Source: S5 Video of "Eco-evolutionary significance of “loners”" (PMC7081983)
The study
The authors plate the social amoeba Dictyostelium discoideum without food on non-nutrient agar. Starving cells of this species can gather into multicellular aggregates. The authors compare natural isolates and agar concentrations and ask which cells join aggregates and which do not.

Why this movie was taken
It is an enlarged view of one small region of S2 Video, a time lapse of the natural isolate NC85.2 on 3% agar. Another close-up, S6 Video, shows a different region of the same time lapse. The cells were grown on bacteria, washed and spread evenly before filming. No fluorescent marker is described; images come from a colour DSLR camera on an inverted microscope with a 4× objective, so colours do not report any marker. Single panel, 330 by 330 pixels, 288 frames. The methods state one picture every 5 min for the time lapses; whether the close-up keeps every frame is not stated. No clock or scale bar is visible in the frames seen.

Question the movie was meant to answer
What do the cells in this small region do over time after food is removed: do they move, gather, leave or stay?

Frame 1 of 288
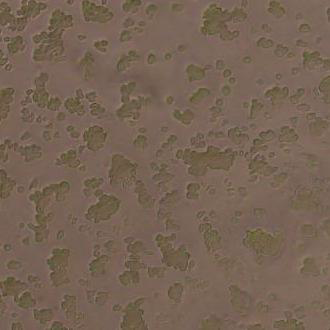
These are Dictyostelium amoebae just removed from their bacterial food, each cell an independent crawler that moves by pushing out actin-driven pseudopods. From other work, starvation stops growth and switches on developmental genes over several hours. Cells sense their own density through secreted factors, then make, detect and degrade extracellular cAMP. Responding cells relay the pulses and crawl up the gradient, often head to tail in streams held together by adhesion proteins, to build a mound that can become a fruiting body. Some cells, the "loners", do not join. This movie asks which course the NC85.2 cells in this patch follow on stiff, 3% agar.

At present the population looks pre-aggregative. Single rounded cells and pairs lie between irregular clumps of a few to perhaps dozens of cells, with bare agar between them. The clumps have lumpy edges where individual cells still show, they share no common orientation, and no streams lead toward a centre. They are therefore probably cells that stuck together during washing or settled together at plating, rather than products of cAMP chemotaxis. One frame cannot show whether the cells are moving, nor which of them have begun to respond to starvation.

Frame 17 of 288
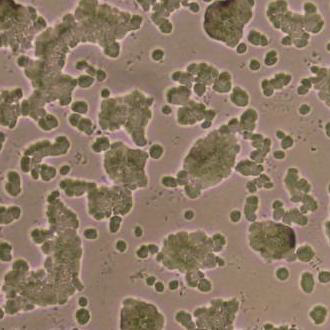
The amoebae are now gathering into larger groups by local contact and sticking, and these groups are still reversible. By frame 4 many scattered cells had joined compact, lobed clumps, and by frame 9 the bare agar held few singles. The clumps seen at plating were therefore at most seeds, since grouping continued on the agar. Neighbouring clumps then met, bridged and sometimes parted: one curved band joined the clump beside it by frame 9, had separated by frame 12, and part of it later merged into a broad, irregular sheet. Small rounded cells and groups lie between the masses again, probably shed from their edges.

If every picture was kept, this took about 80 minutes, whereas cAMP relay usually needs several hours of starvation. With no streams converging on a centre, random crawling plus early adhesion proteins is the likelier cause, perhaps helped by the thinning liquid film. A few clumps have become dense, smooth-edged and darker, so they are probably several cells thick.

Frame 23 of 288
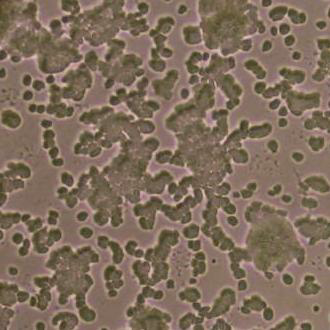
The amoebae have switched from net clumping to net dispersal, so the compact clumps were temporary rather than young mounds. Both of the thickest, smooth-edged clumps relaxed. The upper one had lost its dark rim and begun to spread by frame 20. The lower-right one stayed compact until frame 21, then flattened into a wider, paler disc with a ragged edge, which supports the idea that they were several cells thick. The looser sheets opened cracks and frayed into lobes, short chains and single cells that now occupy much of the formerly bare agar. Merging continues alongside this: the two central sheets met around frames 20–22, and are now joined by thin bridges.

Probably the cells' pull on the agar and their own crawling now outweigh weak early cell–cell adhesion. Secreted repellents, known to disperse crowded Dictyostelium, could add to this, as could changes in the liquid film. The chains point in many directions, so nothing yet suggests cAMP-guided streaming.

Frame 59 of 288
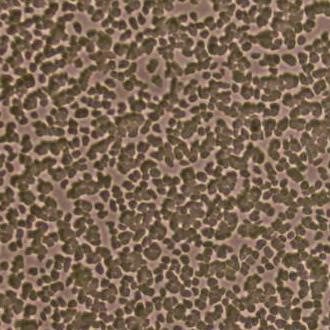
The amoebae have completed their dispersal, replacing large clumps with a fairly even carpet of single cells and small groups separated by narrow gaps. Most of the bare agar filled by frames 35–41, then the remaining groups broke into finer pieces more slowly. The lower-right clump did not simply keep flattening, as the last note implied: it tightened into a smaller, dense disc by frame 35, then had largely come apart by frame 41.

Cells cover about 60% of the agar by frame 59, up from about 40% at frame 23. Cells released from multilayered clumps probably account for much of this. A second close-up from the same time lapse reaches the same cover, so arrivals from outside this patch are unlikely to be the main source, though late divisions could contribute. Crawling combined with weak adhesion, perhaps with mutual repulsion, would even out the density. Many units also look smaller, from clump break-up and perhaps slight shrinkage during starvation.

At 5 min per frame, this is nearly 5 h, when cAMP relay could be starting. Some short files lie roughly parallel, but none converge on a centre, so there is still no visible aggregation.

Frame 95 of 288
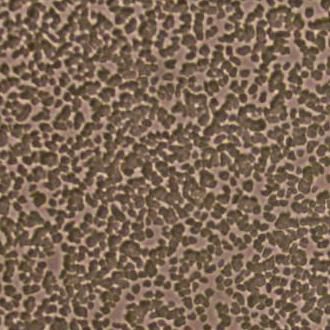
The amoebae are still crawling, but as a patch they hold a near-steady state, with a carpet of single cells and small groups and no net gathering. Bare gaps open and close in different places, and the groups beside them repeatedly merge, split and change shape. One gap in the left half, for example, appeared by frame 65 and had closed by frame 71. This turnover means the even spread is maintained by active movement, not by cells having stopped, although individual paths cannot be followed here.

By frame 95 the cells left of centre are packed somewhat more finely and closely, but this is barely beyond the usual fluctuation and has no inward-pointing streams.

At 5 min per frame, nearly 8 h have passed. Cells are probably acquiring cAMP receptors and stronger adhesion proteins out of sight, since in other strains aggregation is often under way by now. NC85.2 on stiff agar may be slower, or the signalling centres may lie outside this patch. An unaggregated cell here is therefore not yet a loner.

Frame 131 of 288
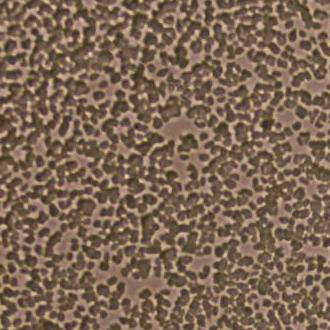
The amoebae are still moving without gathering, so the patch remains a carpet of single cells and small, short-lived groups. The finer packing left of centre has gone, so it was a fluctuation rather than the start of an aggregate. Gaps near the centre and below it have opened since frame 125, bordered by lobed groups. They are among the largest lately, but earlier gaps closed again, so they do not yet show that cells are leaving.

The exception is a small, dense knot in the upper right, visible from about frame 107 and almost stationary while its neighbours rearrange. It is probably several cells stacked tightly together. It looks smaller by frame 131 and has drawn in no streams, so it is not acting as a signalling centre.

At 5 min per frame this is nearly 11 h. Relay is probably delayed, too weak to orient these cells, or organised elsewhere; cAMP itself is not visible here.

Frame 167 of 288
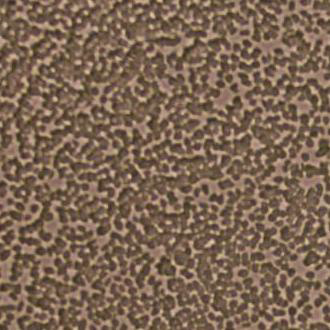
The amoebae have begun to slow down and to move in pulses, though they have not aggregated. Until about frame 143 the carpet kept no trace of its pattern from one frame to the next, so cells were moving at least half a cell width in 5 min. From about frame 144 the pattern partly persists, and the amount of movement rises and falls together across the whole patch, with quieter intervals every three or four frames (15–20 min; a faster rhythm could look the same at this sampling). In a second close-up of the same time lapse, nearby cells share the rhythm but distant ones do not, which argues against uneven camera timing. From other work, cAMP relay travels as waves about 6 min apart (PMC10865387) and makes cells move periodically (PMC6478855). These cells are therefore probably sensing and perhaps relaying cAMP, which is not itself visible.

The large central and lower gaps had closed by about frame 137, so they were ordinary turnover. From about frame 155 cells in the upper left are slightly more closely packed, many in short, curved files. The files branch in several directions and change between frames, so they are not streams. After nearly 14 h, shared timing has not yet produced lasting, directed movement.

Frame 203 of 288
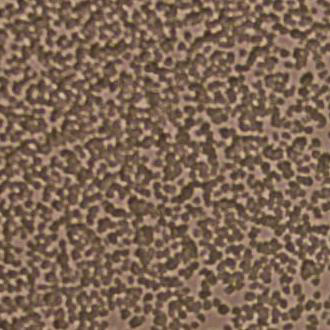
The amoebae still exchange neighbours without aggregating, but they move more slowly, and the patch-wide pulses had faded by about frame 183. About a third of the pattern now persists over one frame, against none before frame 144, although cells cover the same share of the agar. The slowing is therefore not simply due to tighter crowding. It could reflect developmental adhesion, declining reserves or drying of the film.

Cover is becoming less even: cells in the left half stay closely packed, while those toward the right and lower right are separated by more bare agar. Individual gaps still come and go; the broad one on the right at frame 197 had been largely recrossed by frame 203, as others opened along the right and lower edges.

In the wider time lapse from which this close-up was cut, a dense knot was visible by frame 185, about 300 µm beyond the lower edge on the right-hand side, and short streams enter it by frame 203. The thinning on that side fits cells starting to leave toward it, but no streams cross this patch and individual paths cannot be followed. The short files of frame 167 have been replaced by others with different orientations. At nearly 17 h, signalling has organised an aggregate nearby but not here.

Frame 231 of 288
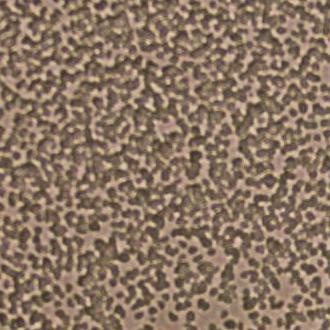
The amoebae are still crawling without aggregating here, and the patch is now losing cover from its lower edge. Cells remain closely packed across the upper and middle parts, but toward the bottom many are separate and rounded. Cells cover about half of the lower strip by frame 231, down from 57% at frame 203, while the upper half barely changes. Gaps there shift and partly refill, but the bare area as a whole keeps growing.

The loss faces the aggregate about 300 µm beyond the lower edge. In the wider time lapse this aggregate draws in radiating streams around frames 203–222 and is a compact mound by frame 231. Cells near the edge have therefore probably left toward it, although single paths cannot be followed and its visible streams stop short of this patch. Gaps among the packed cells are brief: one right of centre at frame 212 had been filled by frame 217.

The short files still point in mixed directions. At about 19 h, cAMP guidance evidently works close by, so these cells may lie at the edge of the aggregate's reach, or may not respond well enough to follow. They still move, but more slowly than before frame 144, so reduced motility could also contribute.

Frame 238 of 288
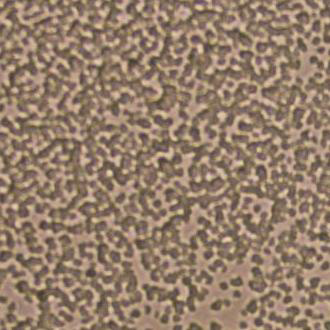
The amoebae continue to crawl and swap neighbours without gathering. Within single frame intervals, the small groups and short files across the packed upper and middle parts change shape and partners, so adhesion there remains brief. The branched files at frame 238 point in mixed directions and do not lengthen into streams.

The sparse zone along the lower edge has lasted. Its bare patch shifts and changes outline as rounded single cells cross it, but it never fills over these seven frames, which modestly supports a real local shortage of cells rather than a passing gap. A smaller opening near the upper right edge, present since about frame 235, is too recent to interpret.

At 5 min per frame, nearly 20 h have passed. Undirected crawling should tend to refill a sparse area, so its persistence could mean that cells there are leaving slowly, perhaps toward a signalling centre outside the patch, or that neighbouring cells hold together just enough to slow refilling. Individual paths cannot be followed to tell these apart.

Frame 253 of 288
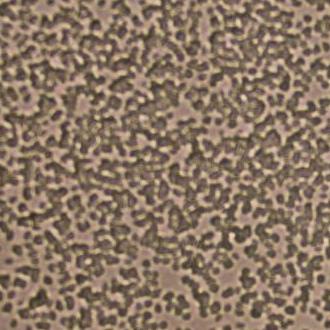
The amoebae are still rearranging without aggregating, but the carpet is becoming more open as cells thin out along the left as well as the lower edge. Small gaps now also separate groups in the upper and middle parts, which were closely packed at frame 238, and many cells there sit in compact, lobed groups or short branched files. No files converge on a centre.

The bare patch near the lower right broke up as rounded cells and small groups spread across it by about frame 248, but the lower strip as a whole stayed sparse. The shortage there has moved about without ending. Openings also appeared toward the lower left and, by frame 253, below the centre.

In the wider time lapse, a second aggregate about 260 µm beyond the left edge has radiating streams by about frame 242, so the new loss on that side probably includes cells drawn toward it. Separate rounded cells keep about the same size, which gives no support to shrinkage as the cause; tighter clustering could still add to it. At about 21 h the pattern also persists more from frame to frame, so the remaining cells are slowing again.

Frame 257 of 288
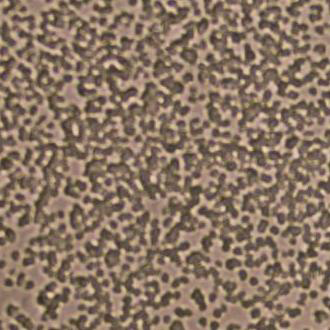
The amoebae keep exchanging neighbours without aggregating, but more slowly, and the more open carpet seen at frame 253 has opened only slightly further. Cells crossed and largely broke up the bare area below the centre by about frame 256, so that opening was ordinary turnover. Meanwhile, the lower left edge became sparser, leaving separate rounded cells, and a small gap left of the upper centre widened over the last two or three frames.

Gaps a few cells wide still fill or open within 10–20 min. With cells about 8 µm across, that needs only about 1 µm per minute when cells enter from several sides, which is slow for crawling Dictyostelium. About half of the pattern now persists over one 5-min frame, so many cells shift by less than half a cell width in that time while others keep crossing gaps. After about 21 h, starvation has therefore not stopped motility here but has been accompanied by marked slowing. Some lobed groups and short files re-form between frames, which suggests limited adhesion. No lasting shared direction appears.

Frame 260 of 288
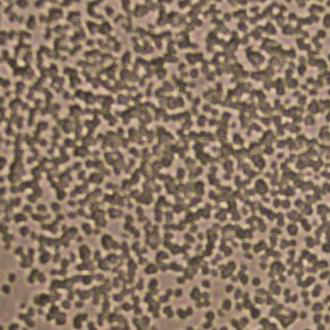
The amoebae are still exchanging neighbours without aggregating, but now gradually, with about half of the pattern surviving one frame and a quarter surviving two. The gap left of the upper centre, which had been widening, was largely recrossed within one or two frames, so it was turnover. Small groups in the left half, including tight rings around a pinhole of bare agar, often change shape and partners, yet others hold: a dark, compact group beside the lower left edge keeps almost the same place. Adhesion or motility therefore varies between cells.

The sparse zone at the lower left edge stayed open through all four frames and has become an almost bare strip with only a few rounded single cells, while the looser zone along the rest of the lower edge also persists. The strip's exact outline may be chance over 15 min, but it continues a thinning of this corner that has gone on since about frame 238. It lies on the side of the aggregate seen beyond the left edge in the wider time lapse, so departure toward that aggregate is a reasonable guess. No files line up away from the strip to show it.

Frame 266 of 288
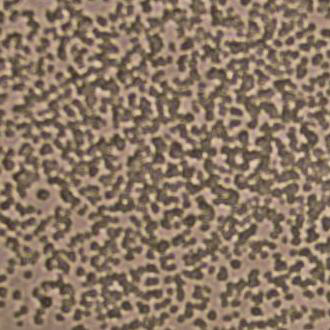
The amoebae are still slowly exchanging neighbours without aggregating, and cells near the lower left edge have spread out without making up the shortage there. The strip that was nearly bare at frame 260 now holds separate rounded cells and small groups, leaving only the extreme corner open. At the same time the cells around the strip have thinned, so the corner as a whole is less covered than at frame 260 (about 36% against 43%). This is redistribution of a shrinking local population rather than recolonisation. A dark, compact unit beside the strip stays almost still while its neighbours move. The bare areas along the middle of the lower edge have been broken up by arriving cells, with little net change in cover there.

A gap farther up the left side has lasted since about frame 261, shifting and changing outline, and now surrounds one rounded cell. At about 25 min it has outlasted most gaps of its size. Slower crawling or brief cohesion among the bordering cells could delay its closure, though chance would also do. Files around it point in mixed directions, so after about 22 h there is still no sign of cAMP-guided streaming here.

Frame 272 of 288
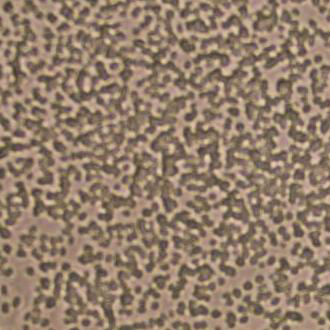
The amoebae are still exchanging neighbours slowly without aggregating, and the lower left corner stays sparse with little net change. The gap farther up the left side, which had surrounded one rounded cell, was crossed and broken up within one or two frames, so its longer life was probably chance. In the corner, a bare strip had reopened by about frame 268. It was partly crossed afterwards, but by frame 272 only a few separate rounded cells lie there, and another gap has opened just above. The dark, compact unit nearby has barely moved since frame 262.

Repeated opening and refilling in the same zone suggests a lasting low density that crawling cells keep crossing without filling. Earlier departure past the edge could explain it, but individual paths cannot be followed. A bare area with rounded singles toward the lower right is too recent to interpret. Short files and rings re-form in mixed directions, with no visible cAMP-guided streaming. At nearly 23 h cells remain motile but sluggish: well over half of the pattern persists across one frame, compared with none before frame 144.

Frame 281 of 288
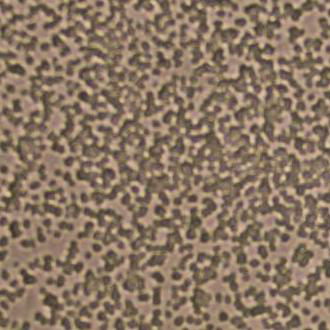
The amoebae are still slowly exchanging neighbours without aggregating, but the looser cover now reaches from the lower left corner well up the left side. The gap just above the corner was crossed by about frame 275. Other openings followed, and by frame 281 a bare band lies above the corner, the corner itself is still open, and smaller gaps higher up separate rounded cells and short groups. The centre and right stay more closely packed. Toward the lower right, small lobed groups have moved among the rounded singles, so that bare area was turnover.

Some gaps still open and close within a few frames, so the cells on the left are motile but probably fewer. Exit toward the aggregate beyond the left edge is the likeliest reason, since it lies on that side in the wider time lapse, but drift toward the denser centre or tighter clustering could add to it; cell paths cannot be followed.

Short files point in mixed directions, so after about 23 h there is no visible streaming here. In the wider time lapse, the neighbouring aggregates have by now compacted, and some have become migrating slugs. Cells still single in this patch therefore look increasingly like loners rather than latecomers.

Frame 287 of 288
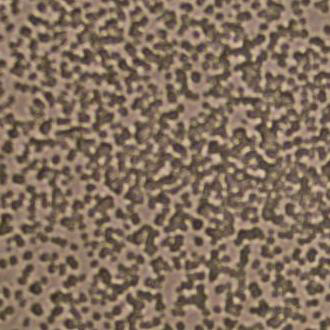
The amoebae are still crawling slowly at the end of the movie, and no aggregate has formed here. The gap in the middle of the left side widened through about frame 283, began to narrow by frame 285 and was crossed by single cells by frame 286. Rounded cells also spread into the bare band above the lower left corner, while the corner itself stayed sparse and new gaps opened higher on the left and below the centre. The left and lower left stay looser than the centre and right, with no further clear loss in these frames.

This is nearly 24 h. Cells now cover about half of the patch, against about 62% near 15 h. Most of the pattern persists from one frame to the next, with typical shifts of 2–3 µm in 5 min. In the second close-up, where aggregation removed most cells, the few left behind move visibly farther per frame, so slowing is not shared by all non-aggregated cells.

In the wider time lapse the aggregates around this patch have matured and several have become slugs. The cells remaining here are therefore best regarded as loners for this round of aggregation. From other work, such cells are alive, motile and able to aggregate after later feeding and renewed starvation (PMC4184345). Why so many remain in this patch is not shown.

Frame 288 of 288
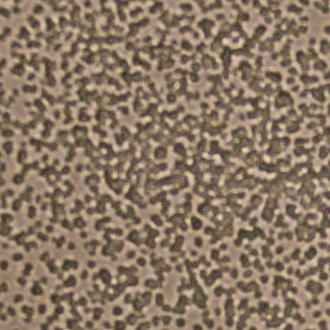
The amoebae have no net change in the last interval and form no aggregate; most of them barely move, while a minority change places. A lobed group right of centre and below it, a rounded dark unit near it and a short central band keep nearly the same place and shape, and much of the surrounding carpet can also be recognised from frame 287. By contrast, on the left, two short, straight files present at frame 287 have shortened, bent or broken into separate cells and small groups. The gap beside them remains open and has changed outline, so contacts there are brief.

Such mixed behaviour fits cells that vary in adhesion and motility and share little guidance. Stationary units may be cells that adhere more firmly, are pausing or are failing after a day without food; one interval cannot tell which. The record ends at about 24 h with these cells unaggregated, while neighbouring aggregates in the wider time lapse have become slugs.

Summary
Starved Dictyostelium amoebae crawl with actin-driven pseudopods. From other work, they then normally relay cAMP pulses, stream and build mounds. Here, at 5 min per frame (confirmed by the clock on the wider time lapse), the cells first gathered into larger clumps by contact and sticking (frames 1–17, about 80 min). From about frame 20 these clumps loosened, and by frame 59 (nearly 5 h) single cells and small groups formed a fairly even carpet covering about 60% of the agar.

Until about frame 143 (12 h) this carpet rearranged completely within each 5-min frame. From about frame 144 to 183 (12–15 h) movement slowed and pulsed in step across the patch, which probably reflects travelling cAMP waves, though cAMP was not visible. Slowing resumed after about frame 245, and by the end most of the pattern persisted between frames. No streams or mound formed here. Cover fell from about 62% to 49% after 15 h, first along the lower edge (from about frame 200), then on the left (from about frame 240). These sides face aggregates that appear about 300 µm below and 260 µm to the left in the wider time lapse.

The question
The cells move throughout, but quickly at first and sluggishly at the end. They gather only temporarily, in the early clumps (frames 4–17), which disperse by frame 59. They do not aggregate in this patch by frame 288 (24 h). Some probably leave: cover falls by about a fifth, mainly at the margins facing aggregates, while the size of isolated cells hardly changes. Departure itself was not tracked, and death or tighter clustering could add to the fall. The patch stays occupied, though the same cells need not have stayed. By the end, aggregates around the patch have matured into slugs in the wider time lapse, so the remaining cells are best called loners for this round. Whether they could join a later one is not shown.

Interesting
1. Early clumping reversed before any streaming, and cover rose equally in a second close-up, so unstacking of clumps is likelier than immigration; late divisions could add. Early adhesion may hold cells until crawling, repulsion or drying of the film overcomes it. The reversal is clear, its cause uncertain. Test with calcium chelation, adhesion mutants such as *cadA*⁻, controlled humidity and nuclear counts.

2. Cells pulsed together for about 3 h yet never streamed here. Synchrony faded with distance over several hundred micrometres and was weak or absent before and after, so camera timing is unlikely. The cells may sense cAMP without following it, or lie between competing centres. The pulsing is well supported, the cAMP link a guess. Test with a cAMP reporter such as Flamindo2, imaged every 30 s.

3. Two regions of one plate ended very differently. Both began with similar cover, but the second close-up fell to 11% as an aggregate formed at its edge, while this one kept 49%. The remaining cells here also slowed far more. Distance from a centre, late slowing or poor response could each strand cells. The contrast is clear, its cause is not. Test by tracking sparse labelled cells across the whole field and applying cAMP pulses to the stranded region.

